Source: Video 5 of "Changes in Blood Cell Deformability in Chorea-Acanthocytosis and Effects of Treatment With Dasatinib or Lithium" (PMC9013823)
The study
Chorea-acanthocytosis is a rare inherited neurodegenerative disease caused by loss of VPS13A, in which some red blood cells, called acanthocytes, carry thorn-like protrusions. The authors flow blood from patients and healthy donors through microfluidic channels to study cell deformability, also during dasatinib or lithium treatment.

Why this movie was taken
It is one of the example recordings for the low-shear-stress shape analysis, here of acanthocytes. Cells pass through a square channel 10 µm wide and about 5 mm long, filmed near its end, and are classified by eye. The images are greyscale, with no fluorescent marker. Top: a long strip of the channel (scale bar 20 µm). Below: an enlarged view that appears to follow one cell (scale bar 10 µm). The printed clock runs from 0 to 1390 ms. Which patient, and whether treated, is not stated.

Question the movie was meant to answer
What shape does an acanthocyte have as it travels along the channel, and does that shape change in the flow?

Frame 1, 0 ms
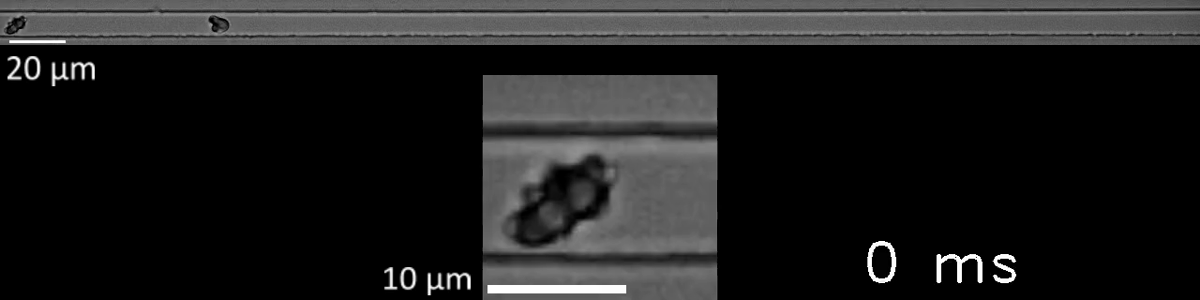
The cell in the enlarged view is a red blood cell that has lost the smooth biconcave outline: several rounded knobs stand out from its rim and both ends, as expected of an acanthocyte. It is 9–10 µm long and about 5 µm across including the knobs, lies obliquely in the channel and spans much of its width without clearly pressing on either wall. Contrast here comes from refraction and haemoglobin absorption, so the paler central patches could be thinner regions, or membrane folds seen at this tilt. A second irregular cell, with a rounded leading end and two trailing lobes, lies a little over 70 µm ahead, too far to touch it.

A red cell has no nucleus. Its shape is set by the lipid bilayer, the spectrin–actin network anchored beneath it and the cell's volume. In healthy cells, a compliant membrane and surplus area let flow reshape the cell, typically into parachute-like or slipper forms in narrow channels. In chorea-acanthocytosis, loss of VPS13A, a lipid-transfer protein, is linked in other work to raised Lyn kinase activity and weakened band 3 attachment to the membrane skeleton [PMC11983514], which probably contributes to the spikes.

Low shear now tests whether this cell yields to the flow, or keeps its knobs and merely turns. One still image cannot separate these.

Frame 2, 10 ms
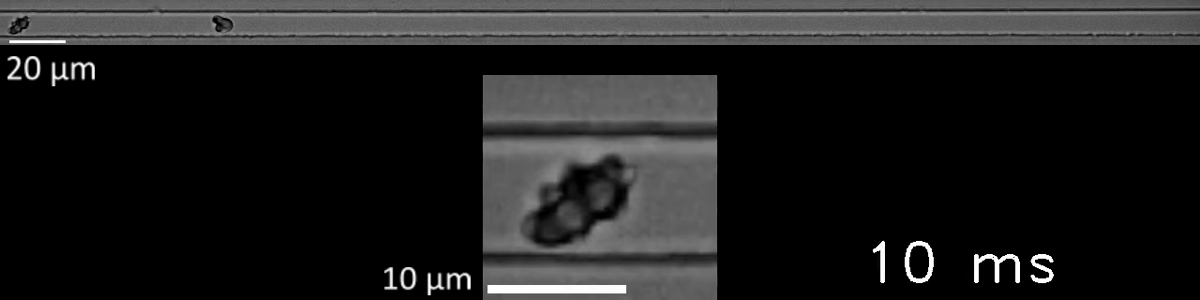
The acanthocyte is carried downstream as a whole, with no resolvable change of shape. It advances about 1.3 µm in 10 ms, roughly 0.13 mm/s, while its knobs keep their places around the rim and its oblique tilt holds. The second cell moves about as far, so the spacing is kept and both are probably riding the same flow at similar speeds.

This does not yet show that the cell is stiff. In other work, red cells take around 100 ms to recover from a deformation, so 10 ms is too short for much bending, or for much turning at this gentle flow. The history matters more: at this speed, if constant, the roughly 5 mm already travelled took tens of seconds. The knobbed outline is therefore probably what remains after long exposure to flow. That would fit a membrane skeleton that holds the protrusions against low shear, though slow rotation could still alter the outline we see.

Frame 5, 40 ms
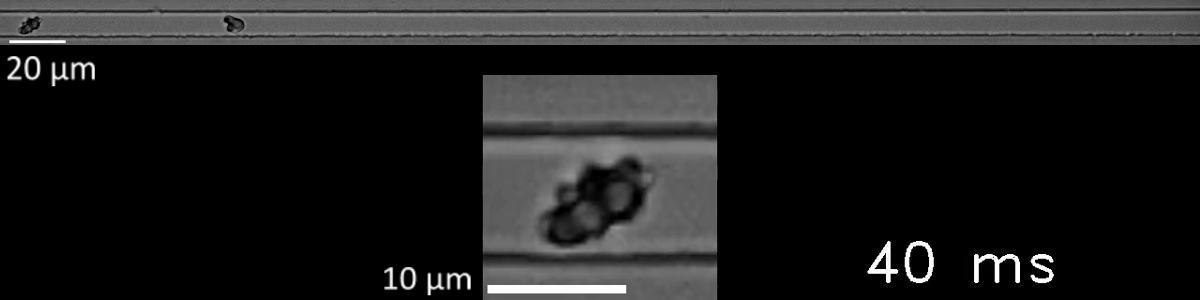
The acanthocyte is carried along without visibly changing shape, but it has already begun to turn. In 30 ms it moves about 4 µm, still near 0.13 mm/s, while its long axis swings 2–3° toward the channel axis, a rate of roughly 75° per second. The second cell keeps pace, so the flow is steady. The small side knob, the knobs at both ends and the two pale patches turn together and keep their places relative to one another, so the membrane is not circulating around the contents.

So small a turn is easily missed over 30 ms, but it is what weak shear would do to a body whose centre sits about half a micrometre off the midline, where shear on opposite sides does not quite cancel. The load is also weak. Assuming a water-like medium, the viscous stress is probably below 0.1 Pa, whereas a red cell's spectrin network resists shear at roughly 1 Pa on the scale of a cell. The preserved knobs therefore show a stable shape under gentle flow, but not that this cell is stiffer than a healthy one.

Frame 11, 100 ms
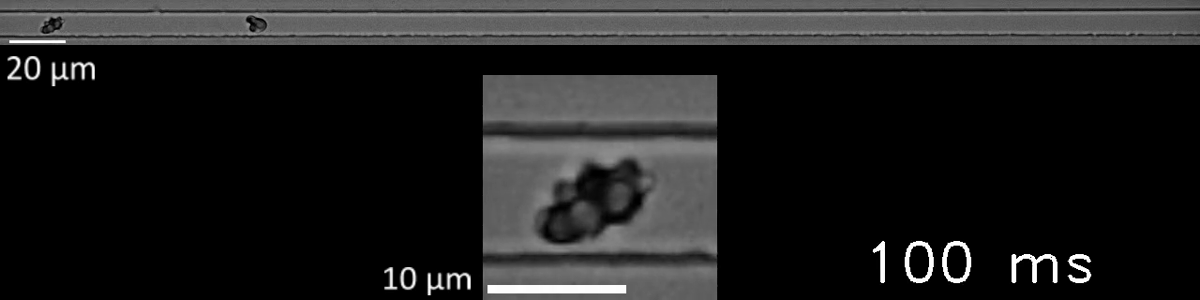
The acanthocyte keeps its knobbed form while it turns steadily and drifts about 8 µm further, still near 0.13 mm/s. Its long axis swings another 4° or so in 60 ms, holding the earlier rate of about 75° per second, and has now turned some 7–8° since the start; the trailing end edges away from the nearby wall. The side knob and both pale patches keep their order and the cell's length is unchanged, so this is a turn of the whole body and neither a stretch nor a circulating membrane. A small residual shear across this body, which sits slightly off the midline, would turn it this way.

The record now covers about 100 ms, comparable to the 100–300 ms in which red cells recover their shape in other work [PMC7303906], and no knob has smoothed out or newly formed. That supports a shape held by the membrane and its skeleton. The second cell keeps its spacing, its outline and its orientation, so it is not turning measurably in the same flow.

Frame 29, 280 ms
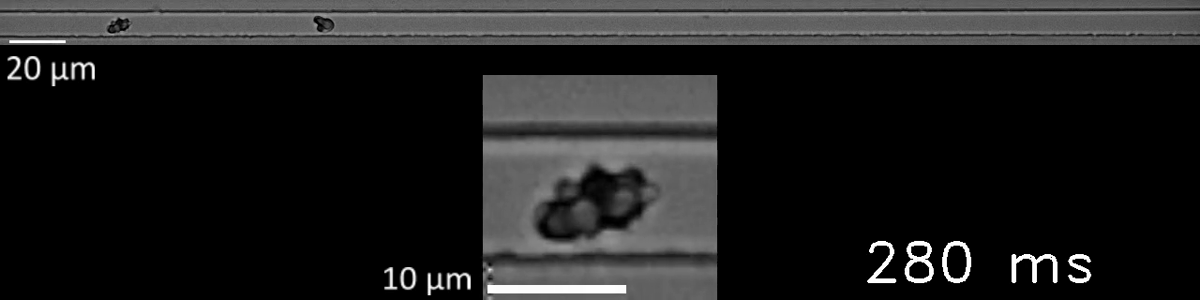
The acanthocyte goes on turning almost as a solid body, but the turn is now slowing as the cell nears the channel axis. Its long axis swings about 9–10° in 180 ms: the rate falls from near 70° per second in the first part of the interval to about 30° per second in the last, while the flow carries it another 24 µm at an unchanged 0.13 mm/s. The leading end drops toward the midline and the trailing end lifts slightly from its wall. The cell's span along the channel grows as its span across shrinks, with little change in overall length, which confirms a turn and not a stretch.

The slowing fits an elongated rigid body in shear, which turns slowest when it lies along the flow. The side knob and pale patches keep their order, so the membrane still shows no circulation. The knobs at the leading end stand out more crisply, probably through a slight roll or focus change rather than new growth.

I estimate wall shear near 50 per second, so even the early turn is slow, as expected if opposing shear nearly cancels around the midline. The second cell keeps pace a little over 70 µm ahead without turning.

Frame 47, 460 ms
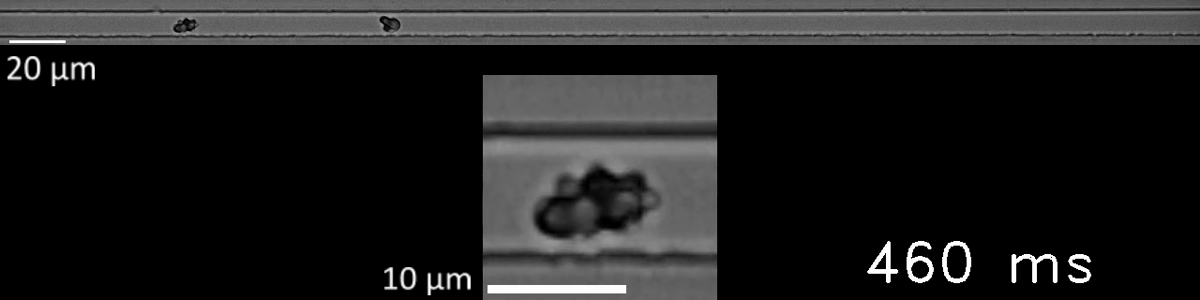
The acanthocyte continues its turn with its spiky form intact, carried about 24 µm further at the same 0.13 mm/s. Its long axis swings roughly another 6° toward the channel axis, near 35° per second and so about half the opening rate, as the leading end dips and the trailing end rises slightly. The direction of the turn hints at its cause: the cell body sits about 0.7 µm off the midline, on the trailing end's side, so the faster central flow should push its inner side forward and turn it this way. By a simple estimate, that offset would turn a free elongated body a few times faster than seen, so the confining walls, or an unseen tilt or offset in depth, probably hold the cell back.

The side knob, the knobs at the leading end and the pale patches keep their order, so the membrane still shows no circulation. Small changes in the leading-end outline fit a slight roll better than remodelling. Nearly half a second of flow has thus reoriented the cell without visibly reshaping it, and the second cell keeps pace.

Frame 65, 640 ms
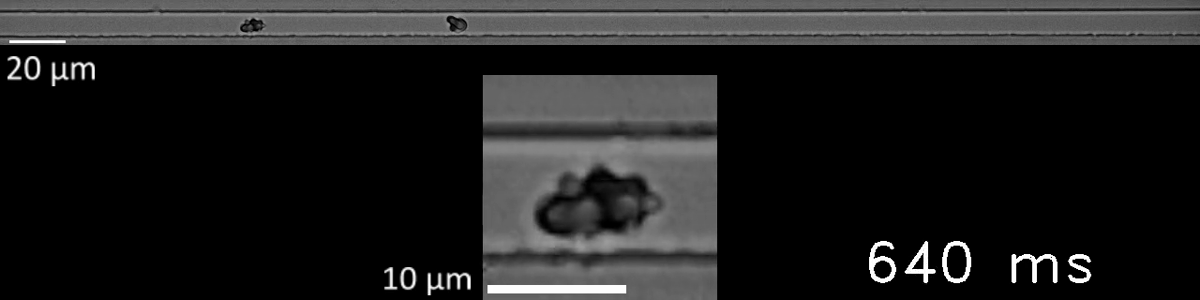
The acanthocyte goes on turning as one body, and more slowly again, as the flow carries it another 24 µm or so at the same 0.13 mm/s. Its long axis comes only about 4° closer to the channel axis in 180 ms, with the leading tip a little lower and the trailing end a little higher. The rate has fallen from about 75° per second at the start to under 25° per second now, so the slowing is clear. Theory predicts this for an elongated rigid body nearing alignment with the flow, although a change in its depth or distance from the walls could add to it.

The side knob, leading-end knobs and pale patches keep their order, so the protrusions have now lasted several times a red cell's usual recovery time. The missing membrane circulation is not itself a sign of disease: in other work on viscous media, healthy red cells also tumble like rigid bodies below about 0.1 Pa, and circulate their membrane only at higher stress [PMC8767062]. The persistent knobs are the more telling feature. The second cell keeps its spacing, its lobed outline and its orientation.

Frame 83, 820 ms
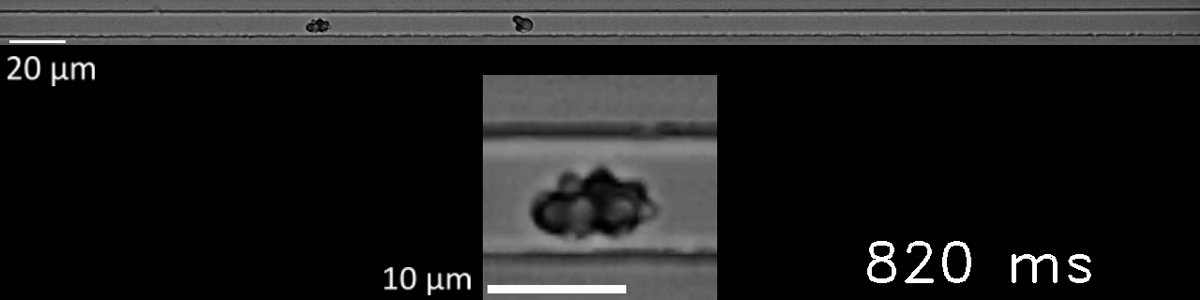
The acanthocyte turns at its slowest so far, still in the same direction and still as one body, while the flow carries it another 24 µm or so at the same 0.13 mm/s. Its long axis turns about 4–5° in 180 ms, roughly 20° per second near the middle of the interval, and now lies within about 5° of the channel axis. The leading tip drops and the trailing lobe rises by only a fraction of a micrometre. The slowing seen since 100 ms has therefore levelled off close to alignment, without the turn stopping.

The side knob, leading-end knobs and pale patches keep their order, with only slight changes in contrast that fit a small roll better than membrane remodelling. If even this slow rate, about 0.4 radians per second, held for the whole passage, the cell could have turned more than once on its way down the channel. One acanthocyte could then present several outlines without deforming, which matters when shapes are classified by eye. A rigid body should eventually swing past alignment; lasting alignment would suggest another stabilising influence. The second cell keeps pace and holds its own orientation.

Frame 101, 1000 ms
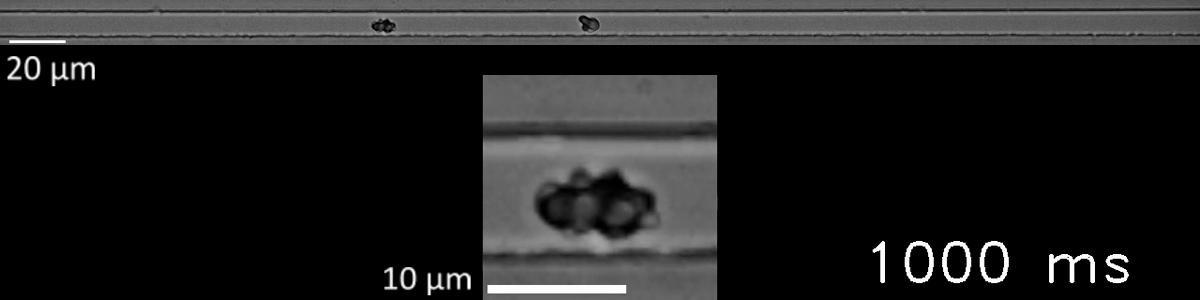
The acanthocyte swings through alignment with the channel, reached around 0.9 s, and is now a few degrees beyond it, still as one body and still carried at 0.13 mm/s (about 24 µm in this interval). The turn has picked up again, to some 8–10° in 180 ms, about twice the previous interval. The leading tip sinks and the trailing lobe rises, while the knobs on the inner side edge forward together. That is the movement expected if they are fixed to a body turning in this direction. Circulating membrane would instead carry them around the rim relative to the two ends, and their order is unchanged.

A pale bump is again easy to see on the trailing shoulder. It is probably the pale bump seen at the trailing end in the first 0.3 s: allowing for the turn, it sits at the same place on the body. It dimmed and has come back into profile, which points to a slight roll rather than new growth.

After a full second, flow has changed the cell's orientation, with no clear change in shape. The cell has not settled: the turn did not stop at alignment and is speeding up on the far side. The second cell keeps pace.

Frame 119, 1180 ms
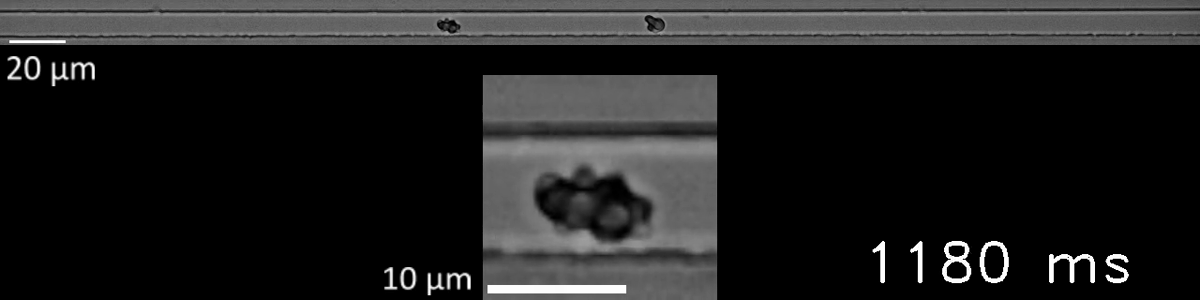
The acanthocyte now clearly tilts the other way, so flow has not locked it along the channel axis. Over 180 ms it turns roughly another 8–11° in the same direction. The leading end sinks toward the nearer wall, the trailing end rises, and the cell's span shortens slightly along the channel and widens across it. The turn is gradual and a little faster than before, near 45–60° per second, as expected of a modestly elongated, irregular body tumbling in weak residual shear just off the midline. This weakens the idea of a stable alignment, although a slow rocking motion remains possible.

The side knobs and pale patches keep their order, so membrane circulation is still not visible. One knob on the inner side stands out more sharply while the pale leading tip fades, and the cell's own length falls by a few per cent, probably because a slight roll brings different protrusions into profile and tips the long axis slightly in depth. The cell still travels at 0.13 mm/s, with its lobed neighbour only a few tenths of a micrometre further ahead than before and unturned.

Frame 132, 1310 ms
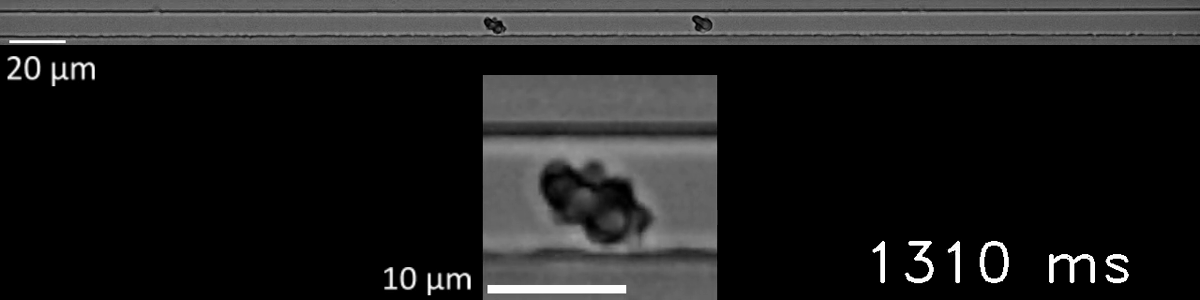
The acanthocyte tumbles further past alignment, and much faster: it turns about 15° in 130 ms, roughly 110° per second, more than in the whole previous 180 ms. The trailing lobe rises as the leading end sinks, while the trailing lobe, side knob and ringed bulge near the front keep almost the same distances from one another. The cell is therefore rotating as one body, with no visible stretching or membrane circulation.

Speeding up away from alignment is what an elongated rigid body does in shear, because the flow pushes more unequally on its two ends as it swings across. For a cell this stubby, that effect alone seems too small, and the cell's centre is moving back toward the midline, where shear should be weaker. Its irregular shape, the front bulge now under about 1 µm from the wall, or a shift in depth that this view cannot show, probably contributes. The faster turn makes a stable alignment still less likely.

A fine point sharpens at the leading tip, probably a protrusion rolling into profile. The cell now lags slightly, near 0.13 mm/s, as its neighbour draws about 0.5 µm further ahead, so faster flow is not the cause.

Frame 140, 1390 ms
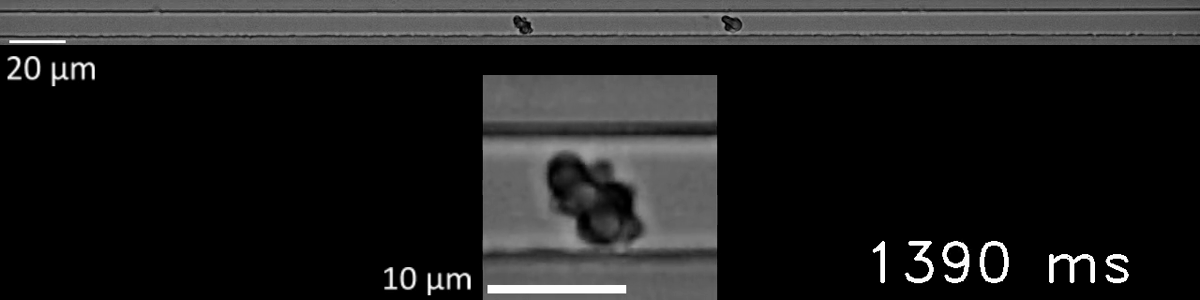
The acanthocyte tumbles faster still, swinging about 16° in 80 ms, near 200° or 3.4 radians per second, the fastest turn so far. The trailing lobe rises about half a micrometre and the side knob moves forward with it, while the ringed front bulge stays under 1 µm from the wall and falls back relative to the trailing lobe. This is what slow fluid holding back the near-wall part would produce, though the wall's own contribution is still a guess. The cell now advances at about 0.13 mm/s but lags its neighbour by a further 0.4 µm, which fits a body reaching across into slower fluid. The 0.4 radians per second used at 820 ms therefore described the slowest phase.

The side knob, trailing lobe and bulge turn together through similar angles, so I still see neither membrane circulation nor bending; slightly shorter distances between them fit a small roll or a tip in depth.

Over 1.39 s, then, this cell keeps its knobs and stays elongated while its tilt reverses, from about 36° one way to 42° the other. Its spans along and across the channel now nearly match only because it lies obliquely. That supports a shape stable under gentle flow. It does not show unusual stiffness, any treatment effect or a complete tumble.

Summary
A red cell's shape is set by its membrane, the spectrin–actin network beneath it and its volume. The flow can deform the cell, circulate its membrane or turn it. This acanthocyte mainly turns. It enters obliquely at 0 ms, 9–10 µm long and about 5 µm across, and travels roughly 180 µm in 1390 ms, near 0.13 mm/s. It turns in one direction throughout, but unevenly: about 75° per second over the first 100 ms, slowing to about 20° per second around 740 ms as it nears the channel axis. It passes alignment near 0.9 s, then accelerates to almost 200° per second and reaches the opposite tilt at 1390 ms. The total is roughly 80°, just under a quarter turn. Weak shear from sitting 0.4–0.8 µm off the midline probably drives it. Slowing near alignment fits an elongated rigid body; the strong late acceleration probably needs irregular shape, wall proximity or a shift in depth as well.

The side knob, pale patches and end lobes keep their order, so no membrane circulation is visible. The projected length falls by about a tenth late on, which fits the long axis tipping in depth, though slight shortening cannot be excluded.

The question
This movie answers it for one cell. The acanthocyte is an elongated, lumpy body with several rounded protrusions, not a parachute or a typical slipper, and the authors' supplement lists it among undeformed acanthocytes. Turned to a common orientation, the frames at 0, 100, 640, 1000 and 1390 ms show the same arrangement of lobes, so the changing outline is orientation and I see no clear flow-induced deformation at this low shear. The pale bump that is clear at 1000 ms sits where one was already visible at the start. Turning without deforming is not special to acanthocytes: in the paper's example of an undeformed normocyte, at about 0.16 mm/s, a smooth disc flips repeatedly between face-on and edge-on. In its examples of deformed cells that I viewed (one normocyte, two acanthocytes), the cell largely holds its orientation, and acanthocytes can appear in that class. A single cell without a stress series cannot show abnormal stiffness or a treatment effect.

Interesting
1. The acanthocyte turns slowly near alignment and faster on both sides of it. A snapshot is therefore more likely to catch it nearly aligned, and one cell could fall into different shape classes at different moments. I am confident of the turn and its uneven rate, less of its cause. Longer tracking, with position across the channel measured in two views, would test periodic tumbling against rocking.

2. Many protrusions look like broad, rounded lobes with pale or ringed centres, not fine thorns. They could be bulges where membrane–skeleton attachment is altered, but refraction or overlap could produce the same look. Confidence is low. Three-dimensional imaging with membrane and spectrin labels, in still and flowing cells, would tell.

3. The neighbour, with a rounded leading end and two trailing lobes, holds its orientation to within about 4° while the acanthocyte turns some 80° in the same flow. It may sit closer to the midline or have a shape that is stable there, perhaps one the flow has bent; the movie does not say which. The gap between them widens by about 2 µm, mostly after 1000 ms, because the tumbling cell slows by a few per cent as it reaches across into slower fluid. I am confident of both observations, less of the causes. Tracking many cells against position, shape and orientation, and stopping the flow to see which shapes relax, would test this.

